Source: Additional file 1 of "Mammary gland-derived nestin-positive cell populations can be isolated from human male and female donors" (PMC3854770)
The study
The authors take breast tissue removed at surgery from female and male donors, mince it, digest it with collagenase and filter it to obtain a suspension of acini (small glandular structures). They place this in ordinary culture plastic and characterise what they obtain, comparing it with material from other glands.

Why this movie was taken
It follows one isolated acinus in primary culture, in a well of a six-well plate kept in a culture chamber on the microscope. The medium is DMEM with serum, with no drug treatment. Imaging is phase contrast at 100x total magnification, a single grey-scale panel with no fluorescent marker; bright and dark reflect optical differences only. One picture was taken every 7.5 min, reportedly for 7 days; no clock is printed, and the file's frame count does not clearly match that interval and duration, so time per frame is uncertain. Scale bar 0.02 cm (200 µm). The donor's sex is not stated for this movie.

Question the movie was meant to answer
What happens to an isolated mammary acinus and its cells during the days after it is placed on culture plastic, and how do the cells behave?

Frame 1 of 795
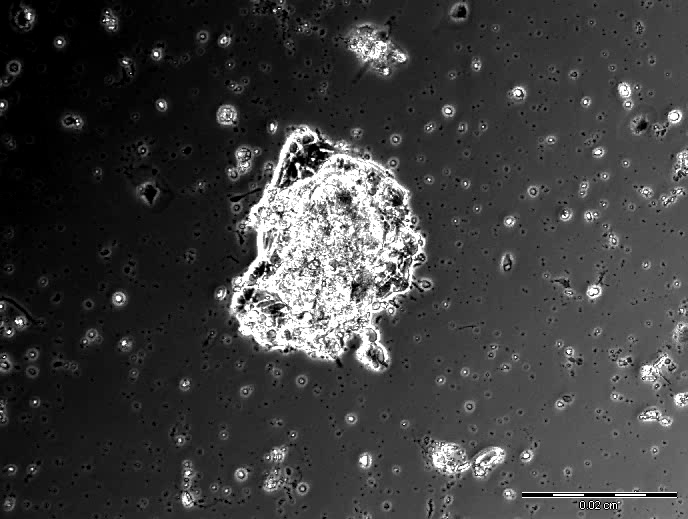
The acinus is a secretory end-piece of the mammary gland. In tissue, luminal epithelial cells surround a lumen, contractile myoepithelial cells wrap them, and a basement membrane separates both from fibroblasts, capillaries and fat. Collagenase cuts the interstitial collagen but largely spares cell-cell junctions, so the epithelium comes out as a clump, often with stromal cells still attached. On plastic in serum, the basement membrane niche is replaced by a stiff surface coated with adsorbed fibronectin and vitronectin. The experiment asks whether cells stay in the clump, or attach, migrate out and divide.

The acinus is still compact, roughly 240 by 300 µm, and its core is too thick for phase contrast to resolve cells. That is large for one acinus, so it may be a small lobule fragment. It has apparently already gripped the plastic: flattened, phase-dark cells line parts of its rim, beneath smooth, taut edges that suggest contractile tension between anchored points. A few dark, spread or spindle-shaped cells lie close by, but one frame cannot show whether they left the acinus or settled separately. The small, round, bright bodies around it are probably unattached single cells, blood cells and digestion debris. No outgrowth sheet exists yet.

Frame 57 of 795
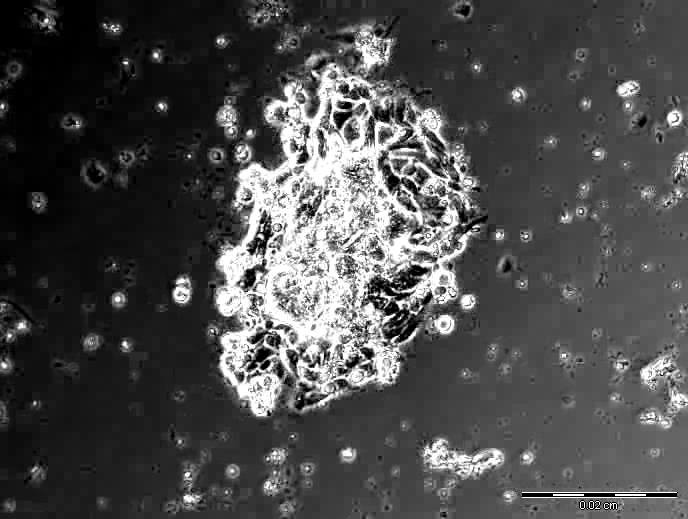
The acinus is unfolding into a cohesive outgrowth: cells leave the thick core, flatten onto the plastic and advance together. Its footprint has grown to roughly 340 by 450 µm, about double the earlier area. Spreading began at the corner where flattened cells were already gripping, then extended along one flank and the base, while the opposite flank lagged behind its taut edge. Elongated, phase-dark cells first fanned outward from the core, then became a more irregular mosaic. They stay in contact, suggesting retained cadherin junctions while integrin adhesions and actin-driven protrusions pull the margin forward. If the stated interval holds, this took about 7 h, too fast for division alone, so the core is probably supplying most of the cells.

The advance is not steady. On the lagging flank, a strand reached out and withdrew, leaving two rounded cells where its tip had been, probably because adhesion there failed. Other rounded cells stud the rim; whether they are loosening, dying or dividing is unclear. Phase contrast cannot distinguish luminal, myoepithelial and stromal cells here.

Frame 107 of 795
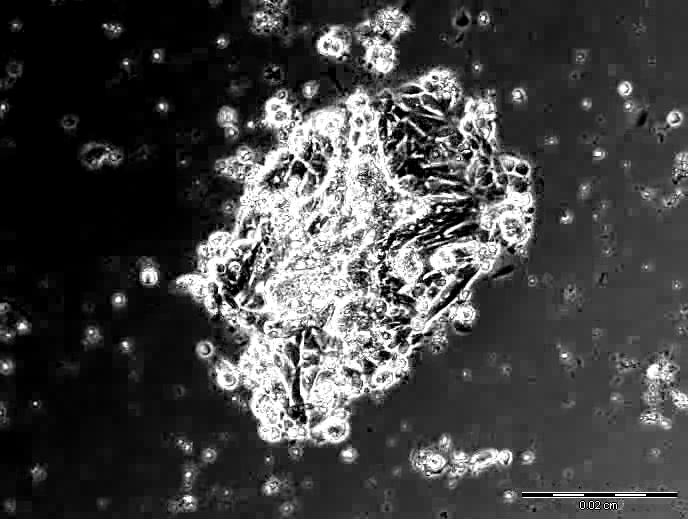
The outgrowth is advancing as a mechanically coupled sheet, though more slowly: its footprint has grown by about a quarter, against a doubling over the previous, similar span. On the leading flank, the margin first drew out into a point at a dark, spindle-shaped cell, with straight, taut edges on either side, as expected of contractile actomyosin pulling between firm anchors. That corner then broadened into a lobed front with many rounded cells, while cells behind it elongated in parallel between core and rim, probably aligning with the tension.

Adhesion failed again at the upper end: a strand stretched toward a neighbouring clump, then parted, leaving rounded cells there as the main edge recoiled. Meanwhile the opposite flank and base pushed outward. A rounded unit about 70 µm across in the core lost its sharp border late on, possibly an alveolus flattening and feeding cells into the sheet. No division can be identified with confidence.

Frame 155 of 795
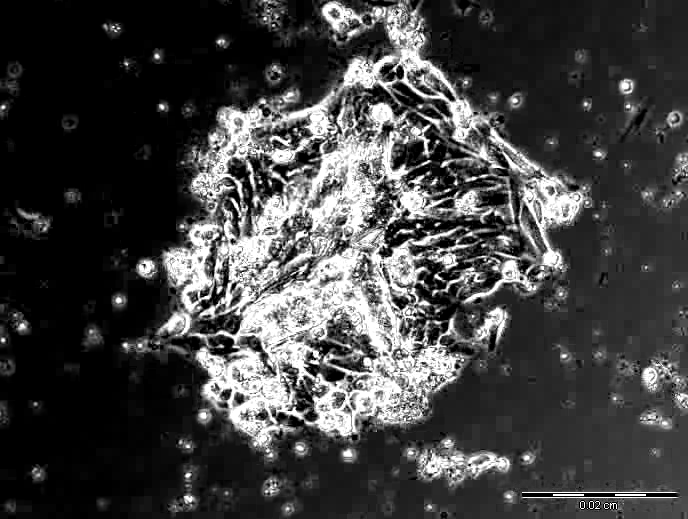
The outgrowth keeps gaining ground, with its footprint up by roughly a quarter, and its cells are organising along lines of tension. On the leading flank, two lobes pulled ahead and left a deep notch between them. Elongated cells then bridged the notch, and a straight bundle now runs about 200 µm between the two corners. Behind it, cells lie in parallel from core to margin, roughly across the bundle. This fits an actomyosin-rich edge pulling between firm anchors, though phase contrast cannot show the force. The upper corner again touches the neighbouring clump, and a narrow strand probes outward from the opposite flank.

The core is thinning unevenly: a band of elongated cells now separates two thick remnants, one still sharply bordered, while spread, polygonal cells widen at the base. This supports the core as the main cell source. Below the leading corner the margin has become indented, probably through local detachment. Rounded cells on the sheet could be mitotic or loosely attached; none visibly completes division.

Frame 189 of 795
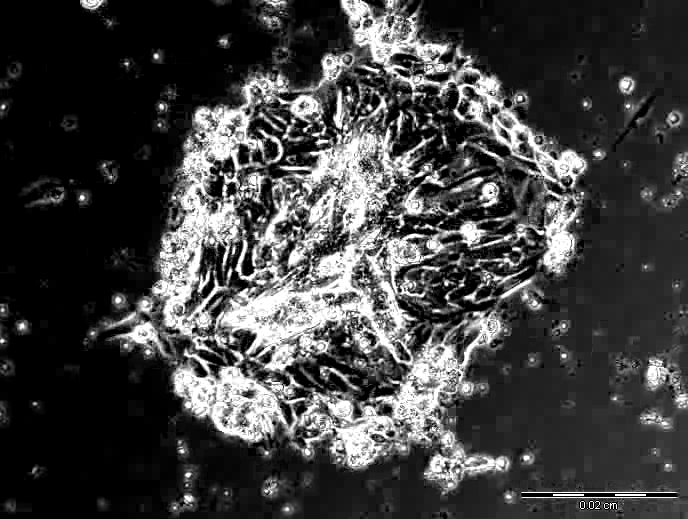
The acinus keeps flattening into one sheet, its footprint up by roughly 15-20%. The gain is mostly on the once-lagging flank and the base, which now touches a small clump lying outside it. The core is still being spent: its sharply bordered lower remnant has narrowed from about 100 to 50 µm to a wedge, while elongated, flattened cells spread across the base beside it. Cells therefore probably move down from the core and outward, carrying a crust of rounded, piled cells at the rim.

On the leading flank, the margin refilled the indentation below the corner, with nearby rounded cells apparently rejoining it. The straight bundle has become a chain of short, rounded or polygonal cells, suggesting that its tension eased or more cells packed in. Behind it, parallel alignment persists. The outer strand rounded up, then sent out processes again, so adhesion is reversible; rounding alone does not show division. A separate spindle cell has become more distinct nearby, possibly a fibroblast.

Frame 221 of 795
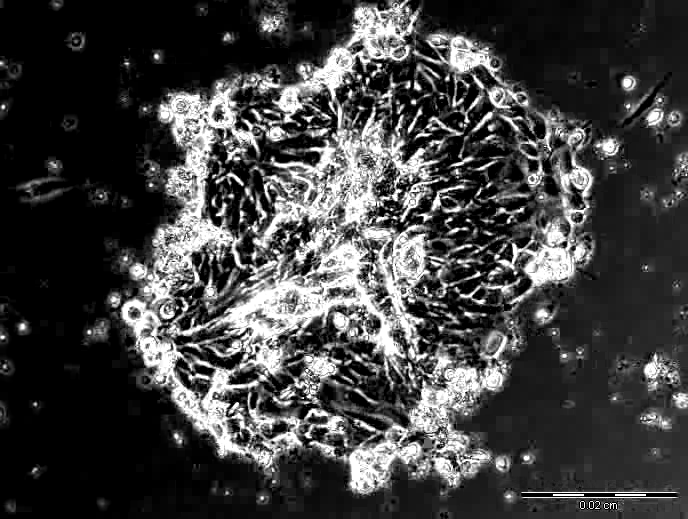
The sheet is absorbing its rim and still drawing on the core, with its footprint up by roughly 10-15%. At the base, the crust of rounded, piled cells thinned, and spread cells now reach close to a smooth, convex margin. The crust cells probably re-adhered and flattened, though some may have been shed. The outer strand beside it was overtaken early, as the sheet filled in behind it.

The core's lower remnant has frayed at its outer end into fibre-like elongated cells that converge on this flank's corner, probably drawn out between the core and a firm anchor. On the leading flank, a strand reached toward the separate spindle cell, then parted late, leaving rounded cells nearby while the margin smoothed. Behind it, the long parallel cells became a tighter mosaic of shorter ones, consistent with eased tension or added cells; division still cannot be confirmed. A sharply bordered rounded unit, about 50 µm across, became distinct beside the core, perhaps a residual alveolus or piled cells.

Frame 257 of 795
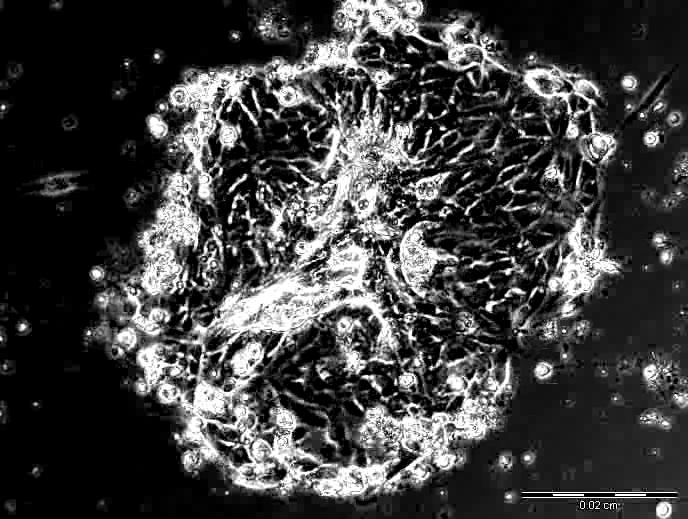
The sheet is rounding out by filling its concavities, with its footprint up by roughly 15%, so growth has not slowed. Between the leading flank and the base, a taut edge spanned the notch and cells filled in behind it, as contractile edge cables do in other epithelia (PMC4510701). The base also moved outward, and the leading margin has reached the separate spindle cell. Near that contact, cells converged on the corner, suggesting a firm anchor.

The opposite corner gave way. The fibre-like cells from the core's wedge still met there until late, then lost their focus; the wedge now ends bluntly inside a new straight edge, with rounded cells beyond it. Adhesion probably failed under tension. Rounded cells also returned along the adjoining base, so its earlier smoothing was not permanent.

The core's descending band has largely dispersed into the sheet. The rounded unit became a half-moon with processes toward the leading flank, favouring spreading of its cells. Beside the notch, one cell separated from the margin, extended a process about 80 µm long away from the sheet and moved roughly 30 µm the same way. It then withdrew the process and rounded up, so it did not sustain migration alone. Division remains unconfirmed.

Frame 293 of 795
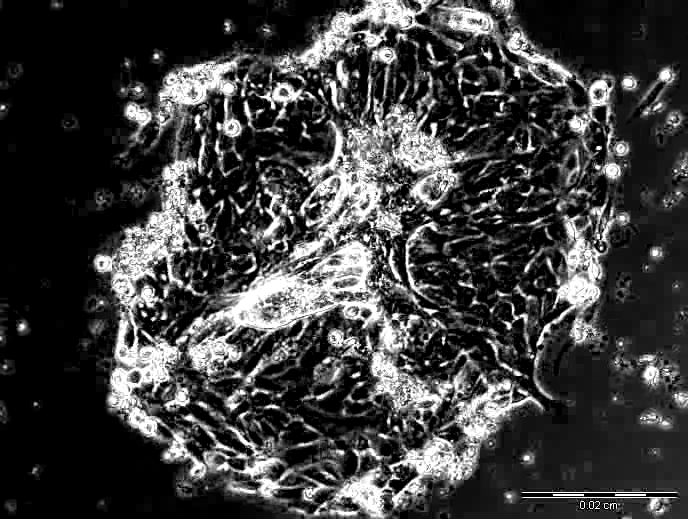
The sheet is extending and refilling the base, with its footprint up by roughly 10%; it now runs past the field at top and bottom, so further totals will be underestimates. At the failed corner, the wedge's strands briefly converged again on a cluster of piled cells, then lost that focus. The margin nevertheless advanced beyond it, and elongated cells now occupy the adjoining base where rounded cells had lain. Detachment there was therefore recoverable, although the wedge is shorter and blunter.

At the opposite end of the base, a dark, spread cell drew the sheet into a point about 100 µm out, with elongated cells trailing behind, much like leader cells in other epithelia. The edge beside it bowed inward, consistent with tension between two anchors.

The half-moon unit vanished late, and a similar mass appeared about 125 µm away beside the upper core within about 15 min at the stated interval. That is too fast for crawling or flattening, so the unit was probably a loose pile that drifted; a curved edge, perhaps a bubble or meniscus, crossed the field shortly afterward, so the medium may have been disturbed. A smooth arc remained in the sheet beside its former place. A solitary spindle cell, probably stromal, crawled up to the lagging flank. Division remains unconfirmed.

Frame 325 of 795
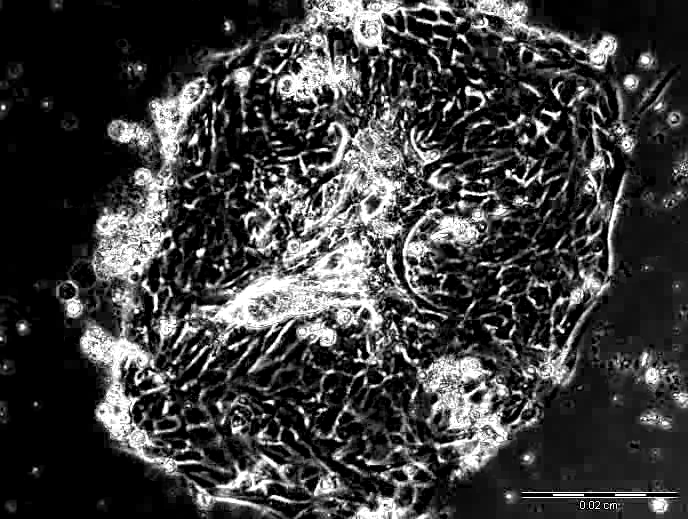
The sheet is rounding off and packing into a mosaic, gaining roughly 10% in visible footprint. The leader-like point at the base soon withdrew, leaving a rounded cell nearby; the sheet then filled the bowed edge beside it behind a taut, nearly smooth margin. On the lagging flank, the upper notch also filled. Leading is therefore temporary, probably with tension shared along the edge. Shorter, polygonal cells are now more widespread, consistent with epithelial packing.

Piled cells appear mobile on top of the sheet. A cluster on the leading margin apparently moved inward by roughly 150 µm, faster than typical epithelial crawling at the stated interval, so it was probably loosely attached and drifting. Rim smoothing therefore need not mean, as I suggested earlier, that crust cells re-adhered.

The core's upper part thinned further, but its wedge persists while cells fan from it toward the base in parallel. Division remains unconfirmed.

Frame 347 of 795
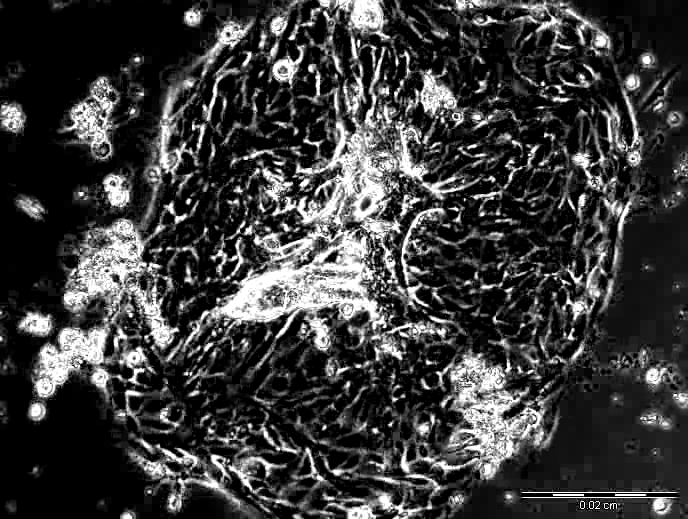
The sheet is shedding or displacing its piled crust while gaining less than about 5% in visible footprint. Along the upper lagging flank, clumps left the margin early and came to lie outside, exposing a smooth, taut edge; lower down, others remain as an outward-pointing chain. These cells were probably held by weak contacts and dislodged by movement of the sheet or medium, although their viability cannot be judged. Another pile that lay on the sheet beside the core disappeared while a similar one appeared about 150 µm farther up, again favouring drift of loose cells.

The adherent cells are reorganising under what looks like tension. Straight, elongated cells now radiate upward and sideways from the upper core, others run parallel to part of the leading margin, and those beyond the wedge again converge on the lagging-side corner. The thick core therefore still seems mechanically linked to the sheet, while the wedge has hardly shrunk, suggesting that its outflow has slowed. Division remains unconfirmed.

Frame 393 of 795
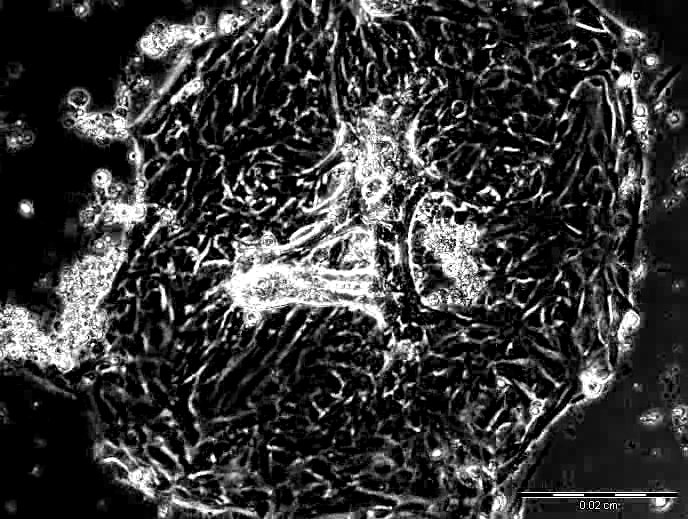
The sheet is advancing again, by roughly 5-10% in visible footprint, mainly along the lagging flank and the adjoining base. On that flank, separate clumps merged into one mass and were displaced outward as the adherent margin straightened beside them. The sheet therefore probably pushes its crust ahead rather than fully absorbing it.

At the leading-flank/base corner, a strand extended early and partly retracted. A straight edge then formed between that corner and the base, suggesting tension between two anchors. Narrow, elongated cells also aligned into a smooth-bordered band just inside the leading margin, though a fold in the sheet could look similar.

The wedge is being remodelled: its outer end shortened and discrete strands opened between it and the upper core, with thinner areas between them. Stretching or renewed outflow could explain this, so its apparent stall was probably temporary. Late on, the pile near the base vanished as a similar one appeared beside the core, over 200 µm away, again favouring drift. Division remains unconfirmed.

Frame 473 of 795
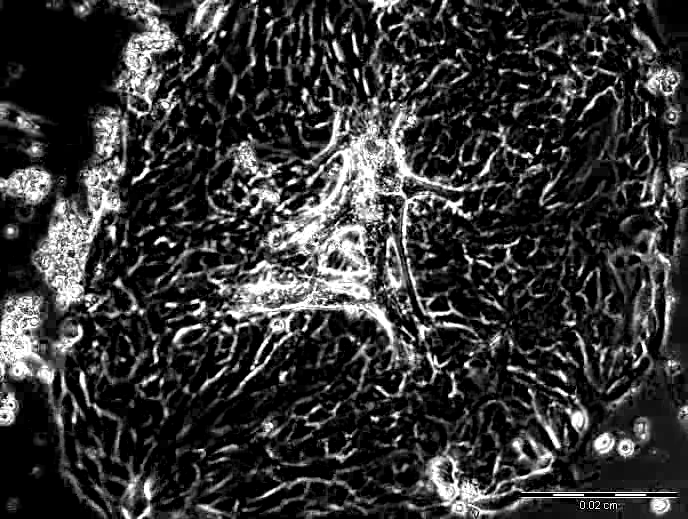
The core is being flattened into the sheet again, and the sheet has grown by roughly 10% in visible footprint. Texture throughout the sheet, not only at its rim, drifts outward from the core at roughly 2 µm/h at the stated interval, with little net rotation, which supports a collective outflow. The wedge lost its thick, blunt end first, then drew out into thin, fibre-like strands that merge with the surrounding cells, so its earlier stall was temporary. The pile beside the core left early, but the smooth arc along its edge stayed, then straightened and joined branching strands with a slit opening beside it. That arc therefore belongs to the adherent tissue, probably a tensed bundle or fold between core and sheet.

The sheet filled in behind the straight edge between leading flank and base, and advanced about 40 µm along the leading margin and at the lagging-side corner. The smooth-bordered band has largely dispersed into ordinary mosaic. On the lagging flank, the crust repeatedly split and regrouped, again suggesting loose attachment. Cells converged on a focus at the base, probably a new anchor.

At the leading-flank/base corner, a rounded body detached and resolved into two similar rounded cells that slowly separated. It was about as large as both together throughout, so a pair may have detached rather than one cell dividing. Division remains unconfirmed.

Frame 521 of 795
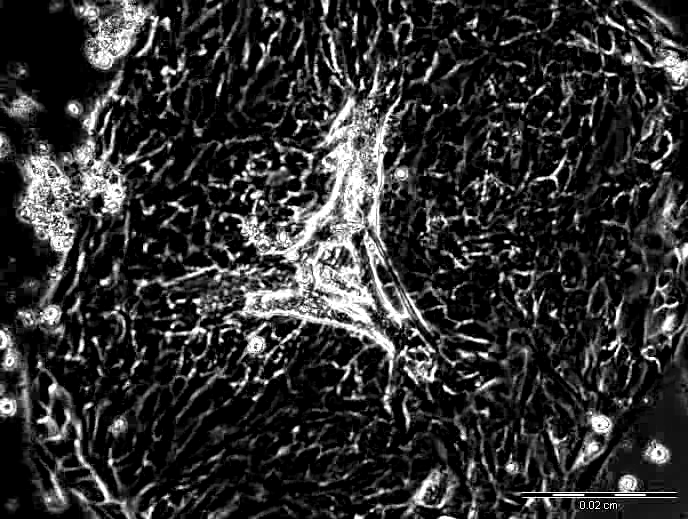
The remaining core is being drawn into a three-armed, taut structure while the sheet around it keeps flattening. The side branch toward the leading flank held for more than half the interval, then disappeared quickly. It left a smooth, nearly straight core edge with a rounded cell beside it, and ordinary mosaic where the branch had been. Its outer attachment probably failed and the strand recoiled, although its cells could also have flattened. The upper core narrowed from about 100 to 60 µm, and its arms have concave edges, as expected of contractile tissue pulled between anchors.

The visible footprint rose by roughly 5%, an underestimate because more of the margin has left the field. At the base, the piled focus largely dispersed early, so that anchor was temporary. On the lagging flank, the lower crust cleared after mid-interval, exposing elongated cells along the margin, while two upper clumps joined. The sheet advanced about 40 µm below them.

At the leading-flank/base corner, one of the two detached rounded cells moved back to the margin and came to lie beside a refractile cell there; the advancing edge then passed outside both. The sheet can therefore take rounded cells back within its edge, although this one stayed round. Division remains unconfirmed.

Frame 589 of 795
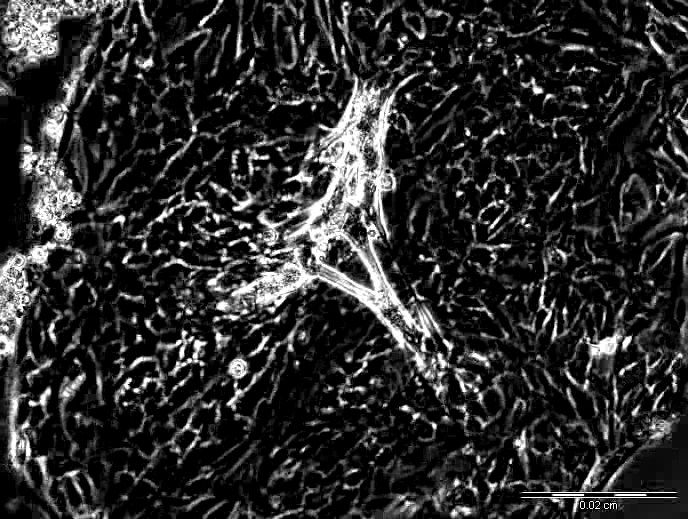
The core is remodelling from a thick mass into a few discrete, tensed strands. The broad concave edge linking its lagging-side and basal arms lasted past mid-interval, then gave way quickly. The lagging-side arm shortened into a blunt, granular patch, while the basal strands straightened into a V around a newly opened triangular gap. The continuous bundle probably slipped or parted, shifting tension onto the basal arm, though spreading of its cells could also have contributed. The upper core has barely narrowed, so thinning is now concentrated lower down.

The sheet still gains ground, by roughly 5% in visible footprint. The lagging margin advanced about 40 µm and the leading-flank/base corner about 50 µm. The outer lagging-flank crust was displaced outward first, and the upper clump later, again suggesting that loose cells are pushed ahead. Rounded cells beyond the leading-flank/base corner gathered at the margin; late on, a similar cluster appeared on the sheet about 120 µm inside, probably by drift. Division remains unconfirmed.

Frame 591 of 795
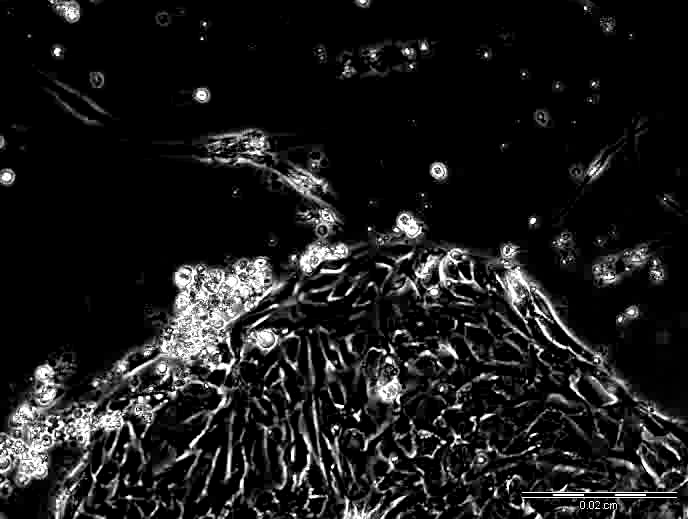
The colony has not collapsed or lost its core. The view has shifted by roughly 550 µm: the core's upper tip, the long cells radiating from it and the lagging-flank crust reappear together, displaced by the same amount, so the change between these frames says nothing about cell movement.

The newly seen upper end shows how far the acinus has unfolded: a continuous sheet reaches about 340 µm beyond the core to a convex margin. Long cells run in parallel from the core toward the rim, whereas cells nearer the margin lie along it, most clearly as narrow cells on the leading side. This fits radial pull inside the sheet and circumferential tension at its edge, though phase contrast cannot show force. Rounded cells are piled outside the lagging side, while most of the leading side is clear, so crust accumulation is uneven. Beyond the edge, separate spindle-shaped cells and a fibre-like group about 200 µm long, probably stromal, lie on mostly open plastic. Division remains unconfirmed.

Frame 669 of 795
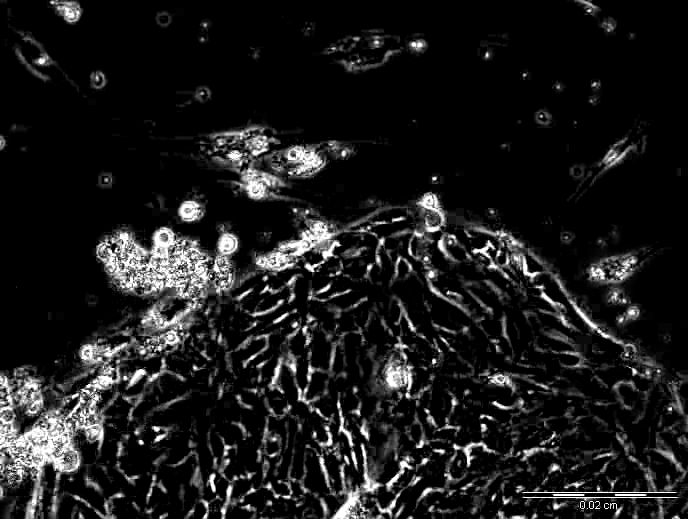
The sheet is advancing as individual cells within it shorten and repack. The margin moved roughly 40 µm outward on the lagging flank and by a similar amount along the lower leading side, with roughly 30 µm at the apex, so expansion is broad rather than led by one flank. Early on, the large crust clump pivoted and slid outward, exposing a smooth, taut edge. It then stayed beside the advancing margin as a compact mass, again suggesting loosely attached cells pushed or rolled aside rather than absorbed. The long parallel cells above the core became shorter and more polygonal, and the narrow cells along the leading rim thinned to a slender edge, so both alignments were temporary. Eased tension or added cells could explain this.

Outside, the fibre-like strand touching the margin withdrew late, leaving its cells bunched, while rounded cells at its former contact spread along the sheet edge. A separate spindle cell crawled about 70 µm away, and two granular groups became more spread or elongated. These probably stromal cells move singly or in loose groups, unlike the cohesive epithelium.

Near the apex, a swollen, rounded profile at the margin gained a central partition within about 30 min at the stated interval, and its two parts then took different shapes. This could be a division, but overlapping neighbours could look the same, so division remains unconfirmed.

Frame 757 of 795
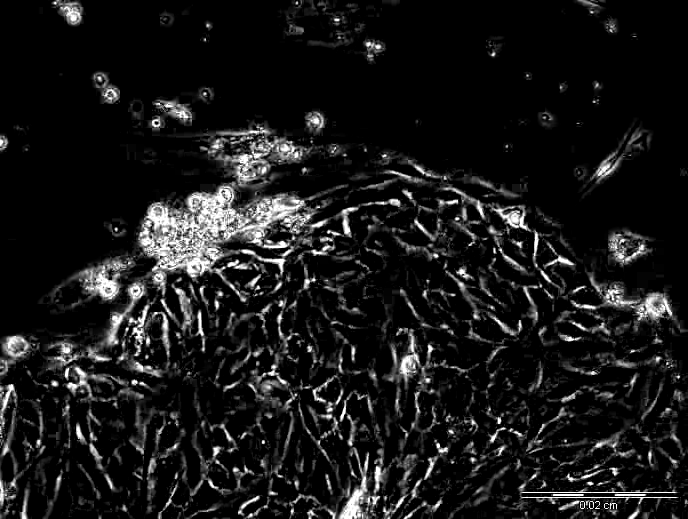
The sheet keeps advancing and turns its peaked apex into a broad dome. Cells first converged on a point at the apex, suggesting a temporary anchor. That focus then dispersed, and the margin smoothed and moved about 60 µm outward, with narrow cells lying along it, as if tension were shared along the edge again. The leading side gained roughly 50 µm, and the apex has nearly reached the fibre-like stromal group.

On the lagging flank, the large crust mass stretched along the margin, partly over the sheet, then compacted higher up. Elongated sheet cells ended beneath it, and granular tissue now extends from its upper end. Part of the mass is therefore probably gripped by adherent cells, so I overstated its looseness. The lower crust largely left the view, exposing sheet cells there. Between them the margin formed a notch, with a flattened cell spreading outside it.

The core's tip changed little. Division remains unconfirmed.

